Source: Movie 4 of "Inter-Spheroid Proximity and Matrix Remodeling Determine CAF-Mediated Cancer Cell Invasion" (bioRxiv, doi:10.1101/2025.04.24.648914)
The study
The authors embed spheroids of 19TT cells (hTERT-immortalised human breast CAFs) and of MCF7 luminal breast cancer cells, alone or together, in 3D collagen-I hydrogels. They film cells and matrix by time-lapse confocal microscopy, and test a matrix metalloproteinase inhibitor in some experiments.

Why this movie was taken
It shows a 19TT CAF spheroid in 3 mg/ml collagen, with no MCF7 spheroid and no inhibitor mentioned in the caption. White: H2B-GFP, marking CAF nuclei, so cell bodies are not labelled. Green: collagen fibres, imaged by reflection of laser light, not a fluorescent stain; brightness can depend on fibre orientation as well as amount. Single panel. Frames 2 h apart, 0 to 24 h (clock printed); 0 h is soon after gelation, about 1 h 10 min after seeding. 10x objective; it is not stated whether the movie shows one plane or a projection. The scale bar has no printed length; probably 100 µm, if the full 849 µm field is shown.

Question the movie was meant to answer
What, if anything, happens to the CAF cells and to the surrounding collagen fibres over 24 h, and where and when?

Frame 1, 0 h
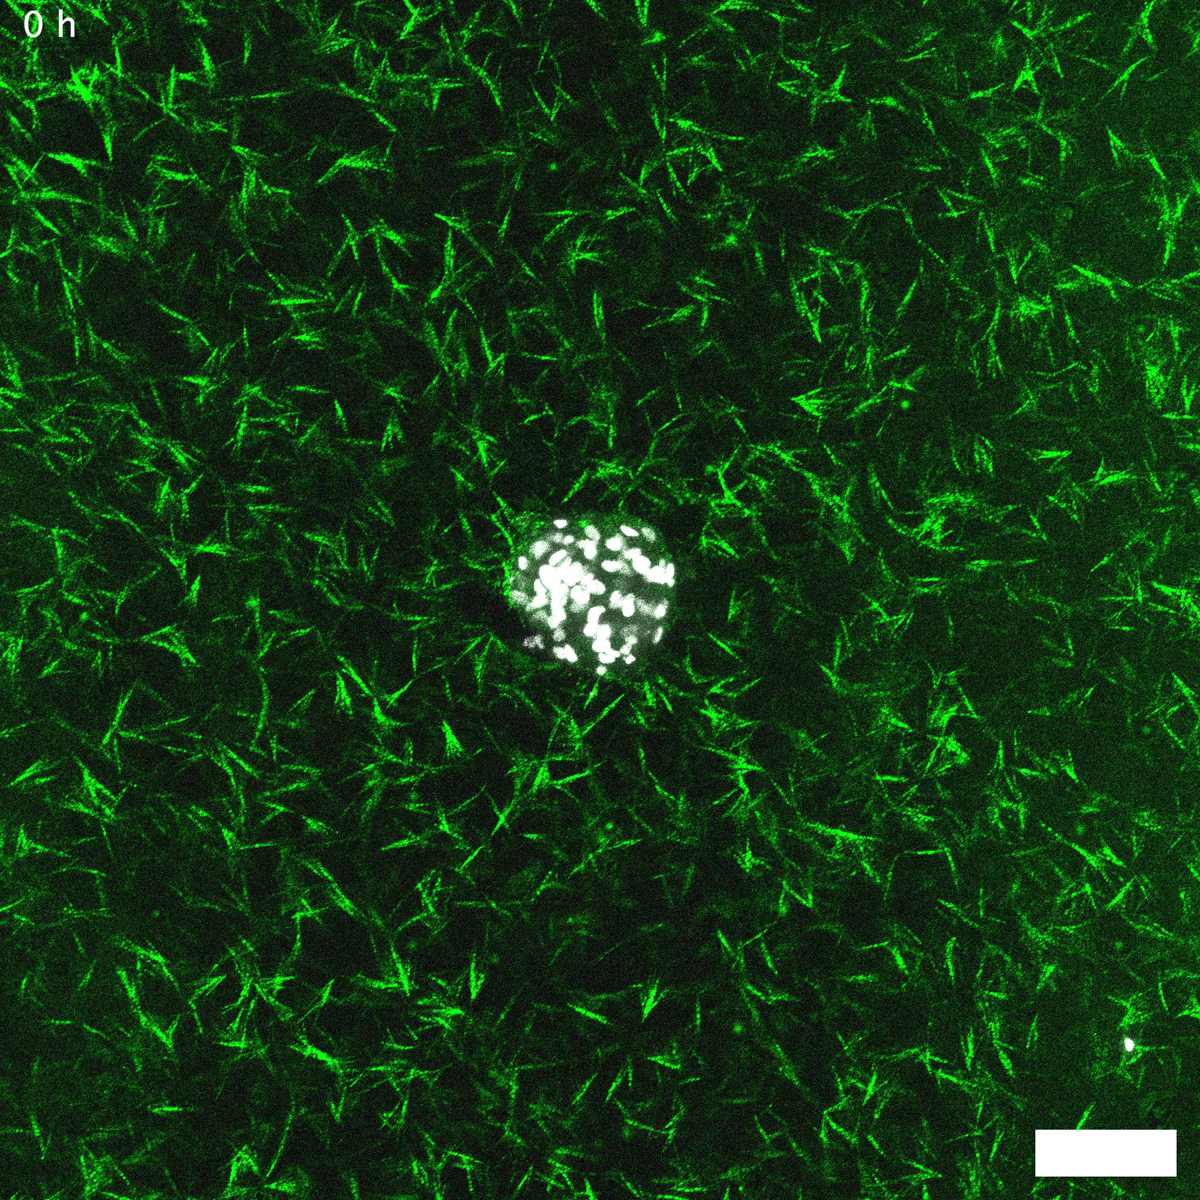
Cancer-associated fibroblasts are the contractile, matrix-remodelling cells of the breast tumour stroma, and here a compact ball of them sits in a collagen-I network they can grip. In other work, fibroblasts bind collagen through integrins, pull on it with actomyosin and spread along it. Because fibrils carry tension, that pull can align and gather matrix well beyond the cells, while membrane-bound and secreted metalloproteinases can cut fibrils and open paths. The experiment asks which of these this CAF line does when no cancer cells are present, and whether matrix change precedes or follows cell exit.

At 0 h the CAFs are still held together. Their H2B-GFP nuclei fill a rounded spheroid roughly 110 µm across (if the bar is 100 µm), and none lies in the gel just outside it. Protrusions could already exist, since cell bodies are unlabelled. One nucleus lies hundreds of micrometres away, probably a cell shed during seeding, as there has been little time to migrate that far.

The collagen has assembled into short bundles and fans pointing in many directions, with no clear radial tracks or dense collar around the spheroid. The network therefore looks largely unremodelled, a useful baseline, although fibrils at unfavourable angles reflect poorly and may be missed.

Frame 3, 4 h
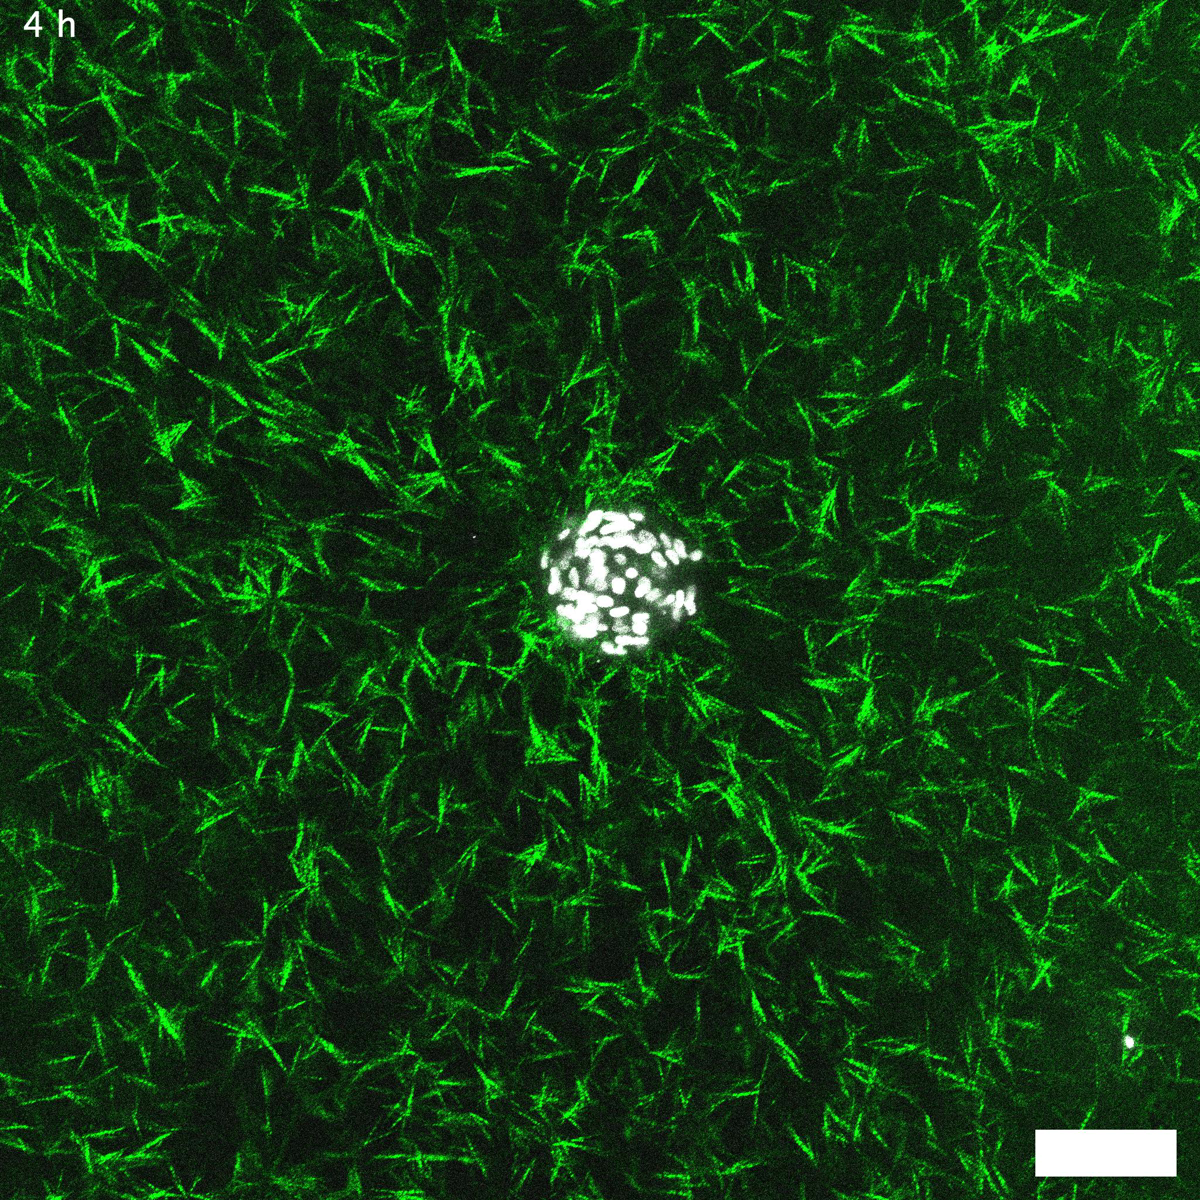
Through 4 h the CAFs stay together but already pull on the matrix. All spheroid nuclei remain inside a rounded outline of nearly unchanged size, so no cell has clearly left. The nuclei change arrangement, either because cells move within the ball or because it is imaged at a slightly different level.

Between 2 and 4 h recognisable fibre bundles converge on the spheroid from every side: by roughly 6–16 µm within about 170 µm of its centre, and still by 4–9 µm at 300–400 µm. Motion toward a common centre, weakening with distance, is what contractile cells gripping a connected network should produce, and drift of the stage cannot produce it. In the study's companion film of an MCF7 spheroid the gel moves by less than about 1 µm in this interval. Before 2 h the fibres also move inward, but their pattern changes even far from the cells and the MCF7 gel creeps inward a little too, so settling or a focus shift contributes there. Similar contraction toward spheroids has been tracked in other collagen gels (PMC7854660).

The spheroid itself moves about 17 µm sideways while the distant nucleus stays nearly in place, probably because traction is uneven. Long-range pulling thus comes before any visible cell exit, although fibres are not yet clearly radial. Integrin grip and actomyosin force remain inferred.

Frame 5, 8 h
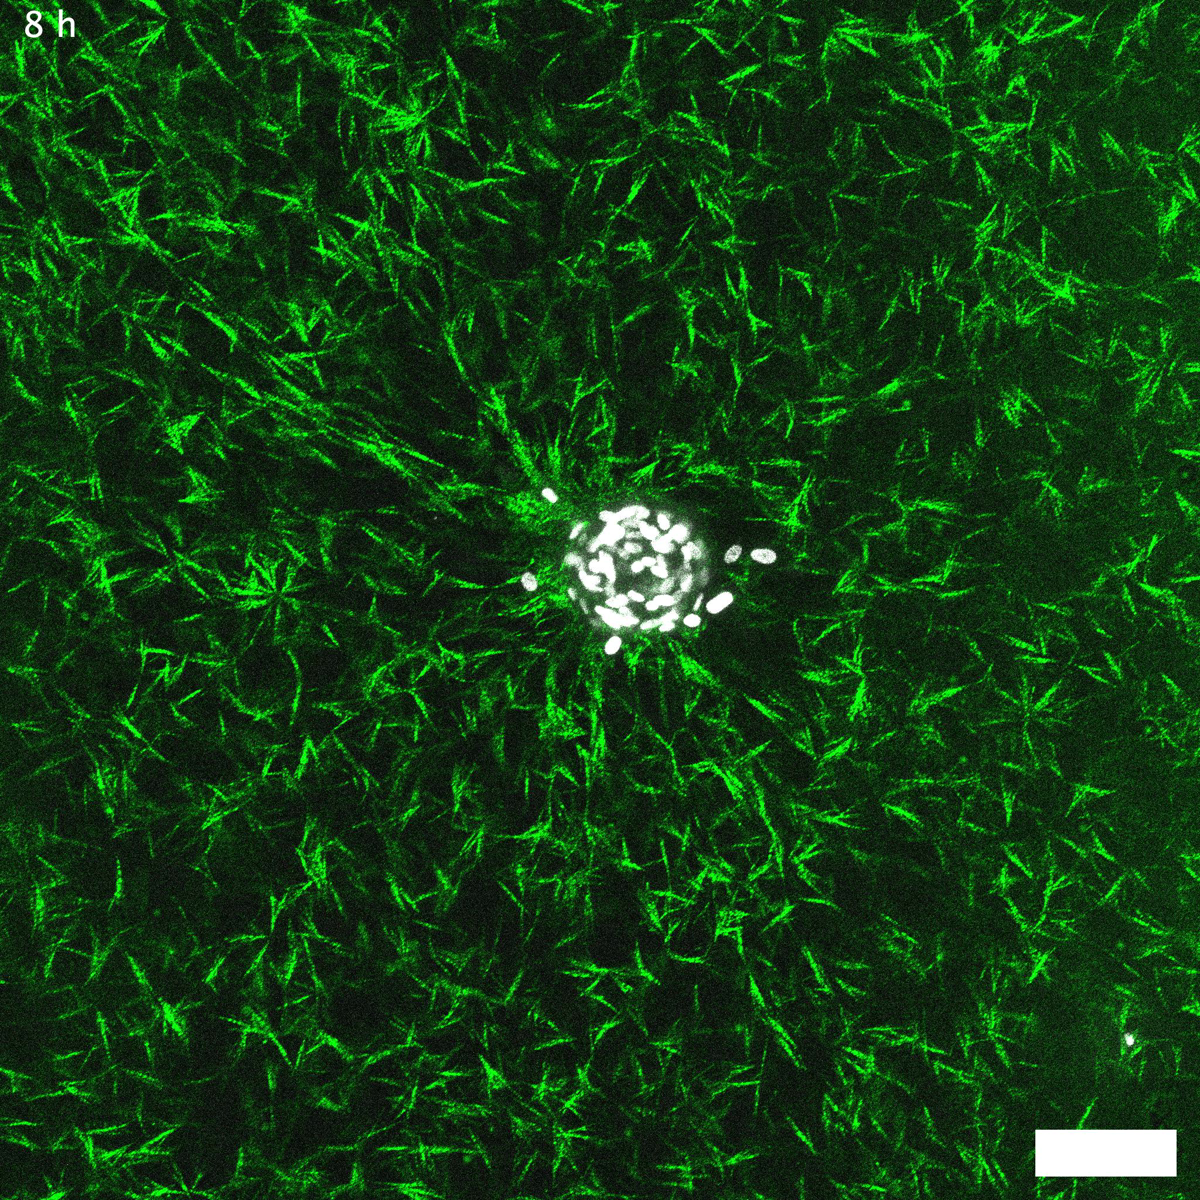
The CAFs now begin to invade a matrix they have already been drawing in from all around, with the densest bundles forming on one flank. At 6 h all spheroid nuclei are still inside, but strands above and to the left converge on the rim; by 8 h they form denser, radial bundles there. From 4 to 6 h nearby collagen above, below and diagonally to the left moves inward by about 8–13 µm, and fibres 300–400 µm away still move by a few micrometres, so the pull is neither local nor confined to the bundled side. The inward motion eases on most sides by 8 h.

The spheroid itself shifts about 17 µm away from the left flank between 4 and 6 h, farther than the collagen directly behind it follows. That probably stretches the network on this side and helps turn its fibres radial. CAFs presumably haul fibrils in through integrins and actomyosin, more strongly in some directions than others.

Between 6 and 8 h about six or seven nuclei appear at or beyond the rim, on several sides, the farthest about 40 µm out. Several are elongated, and two lie in single file, perhaps a leader and follower. The core keeps nearly its former size. Cells also exit where little collagen shows. That side was already dim, possibly from fibre orientation, so the dimness is not evidence of proteolysis.

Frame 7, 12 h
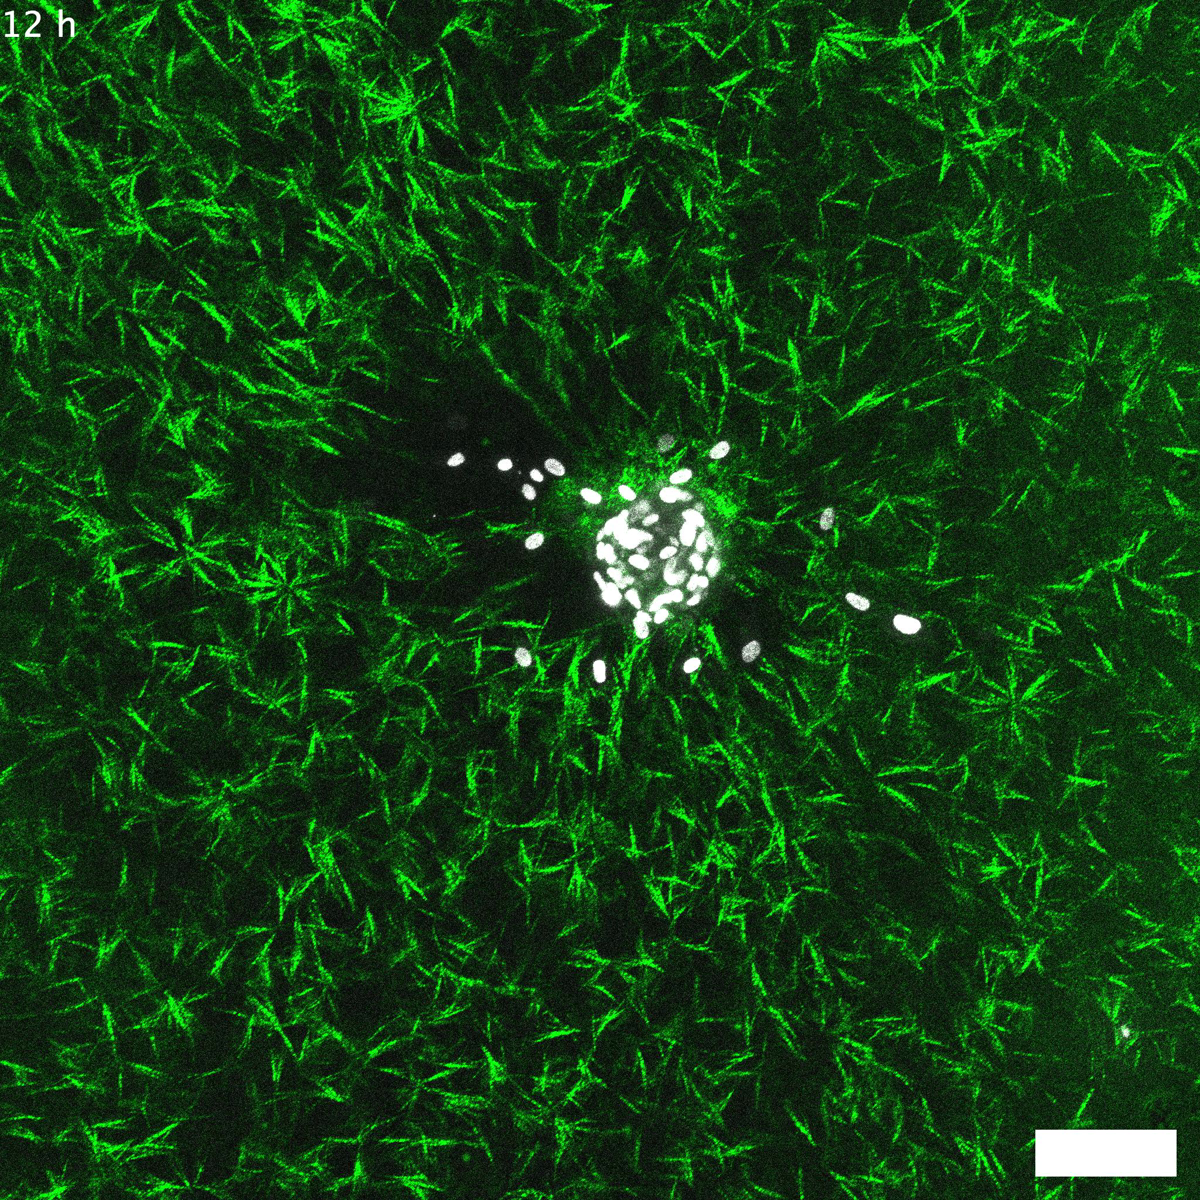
The CAFs now disperse broadly while still pulling on collagen, and on one flank the matrix they had tensed gives way. From 8 to 10 h fibres on the right, where a pair of cells is leaving, move inward by roughly 10 µm. On the left a dark gap opens between the spheroid and its bundles; at 10 h two nuclei sit at the inner end of the long upper-left tract, and by 12 h that tract is largely lost, leaving a void of roughly 7,000 µm² with several nuclei in it.

Between 10 and 12 h the fibres beyond this void move about 5–7 µm away from the spheroid, after hours of inward motion. This outward step is what elastic recoil would look like if the tensed strands broke, were cut by metalloproteinases, or slipped from their adhesions; the movie cannot say which. A focus change explains such a local, directed movement poorly. Collagen meanwhile thickens into a dense, fine-textured cap on the upper rim, probably gathered there by continued traction.

Nuclei outside the core rise from about seven to 17 or 18, with several strung through the gap like cells sharing a path. Invasion speeds up after 10 h: a pair on the right advances at roughly 25–40 µm/h, its leader about 135 µm from the rim. The core shrinks slightly, consistent with cell loss, although division could add some nuclei.

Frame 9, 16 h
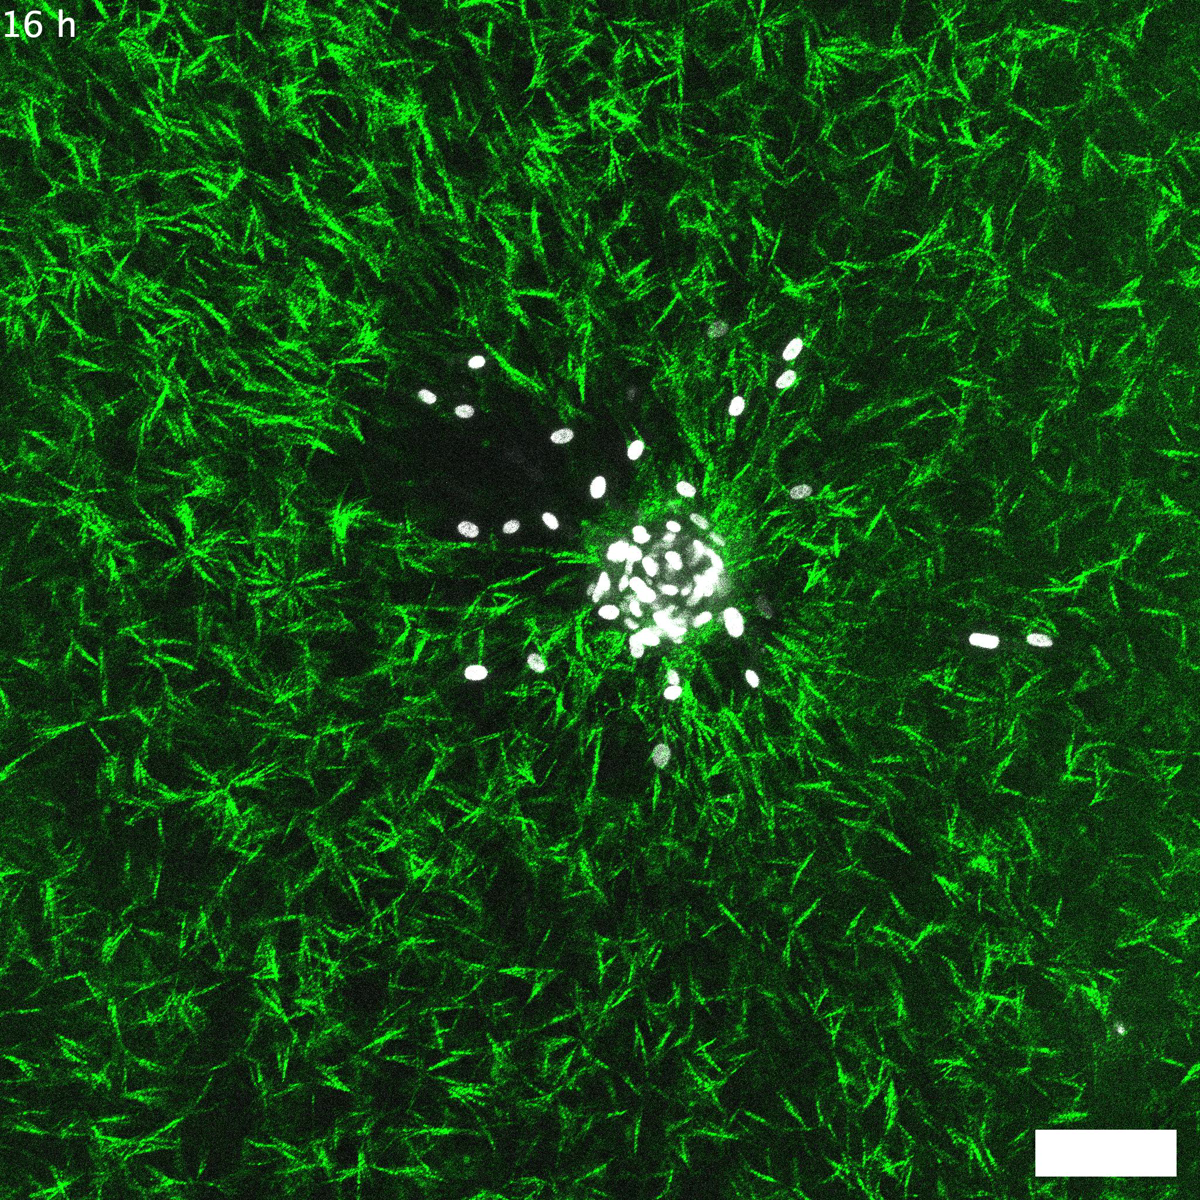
The CAFs are now dispersing on all flanks while renewed traction draws collagen in and more of it lies radially. Between 12 and 14 h fibres below the spheroid move inward by about 14 µm and those above by about 10 µm, among the strongest pulls of the movie, and the motion then slackens. The fibres beyond the upper-left gap also move back inward by a few micrometres, so that flank can still transmit force.

Nuclei outside the core rise from 17 or 18 to about 23, many in short files that suggest cells reusing a leader's path. Two small, closely apposed nuclei in the gap at 14 h could be recent daughters, so division may add to the count. The far pair advances slowly until 14 h, then its front reaches about 220 µm from the rim, at roughly 35 µm/h. Its brighter nucleus now trails, so the cells may have exchanged leadership.

By 16 h the compact upper cap has given way to bundles fanning outward, with more radial strands below and to the left. Traction by the core and departing cells could align them. In other work, invasion from spheroids is biased along radial fibres (PMC8887745), so such strands could guide later leavers.

The upper-left void persists at nearly the same size, and cells cross it, perhaps gripping poorly reflecting fibrils, while radial strands run along its lower edge. The core no longer shrinks; loosening, division or imaging level could offset departures.

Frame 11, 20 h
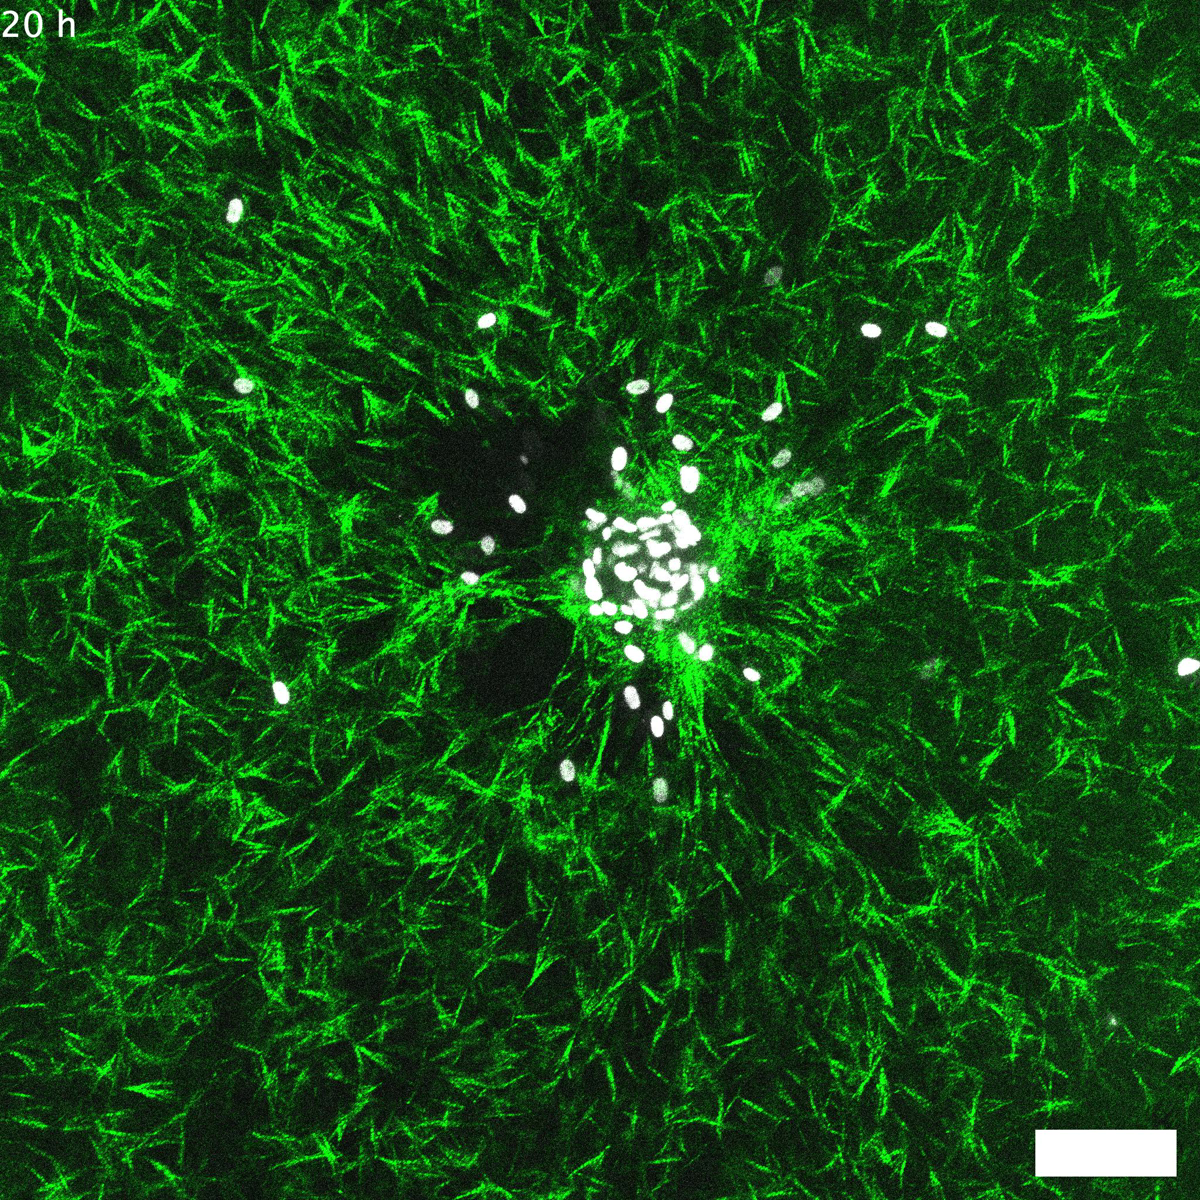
The CAFs now combine long-range dispersal with continued reorganisation of the collagen close to the spheroid. About 30 nuclei lie outside the core, up from about 23. Leaders on both sides move at roughly 30–45 µm/h, one reaching about 340 µm from the rim as its former partner disappears, probably out of the imaged depth. To the upper right, a following nucleus occupies almost the spot its leader held at 18 h, supporting path reuse. The far upper-left nucleus first appears near the field edge at 18 h, too far for a plausible emigrant; it was probably shed earlier, and if it is the same cell at 20 h, it has moved inward.

Collagen thickens on the right and lower rim, while a taut-looking tract forms on the left. Beneath that tract, a second dark void opens between 18 and 20 h. Probably traction bundled fibrils out of this space, perhaps with metalloproteinase cutting. The first gap narrows at its outer side, so it is not a steadily growing digestion zone, though changing focus may contribute. The core keeps nearly the same size.

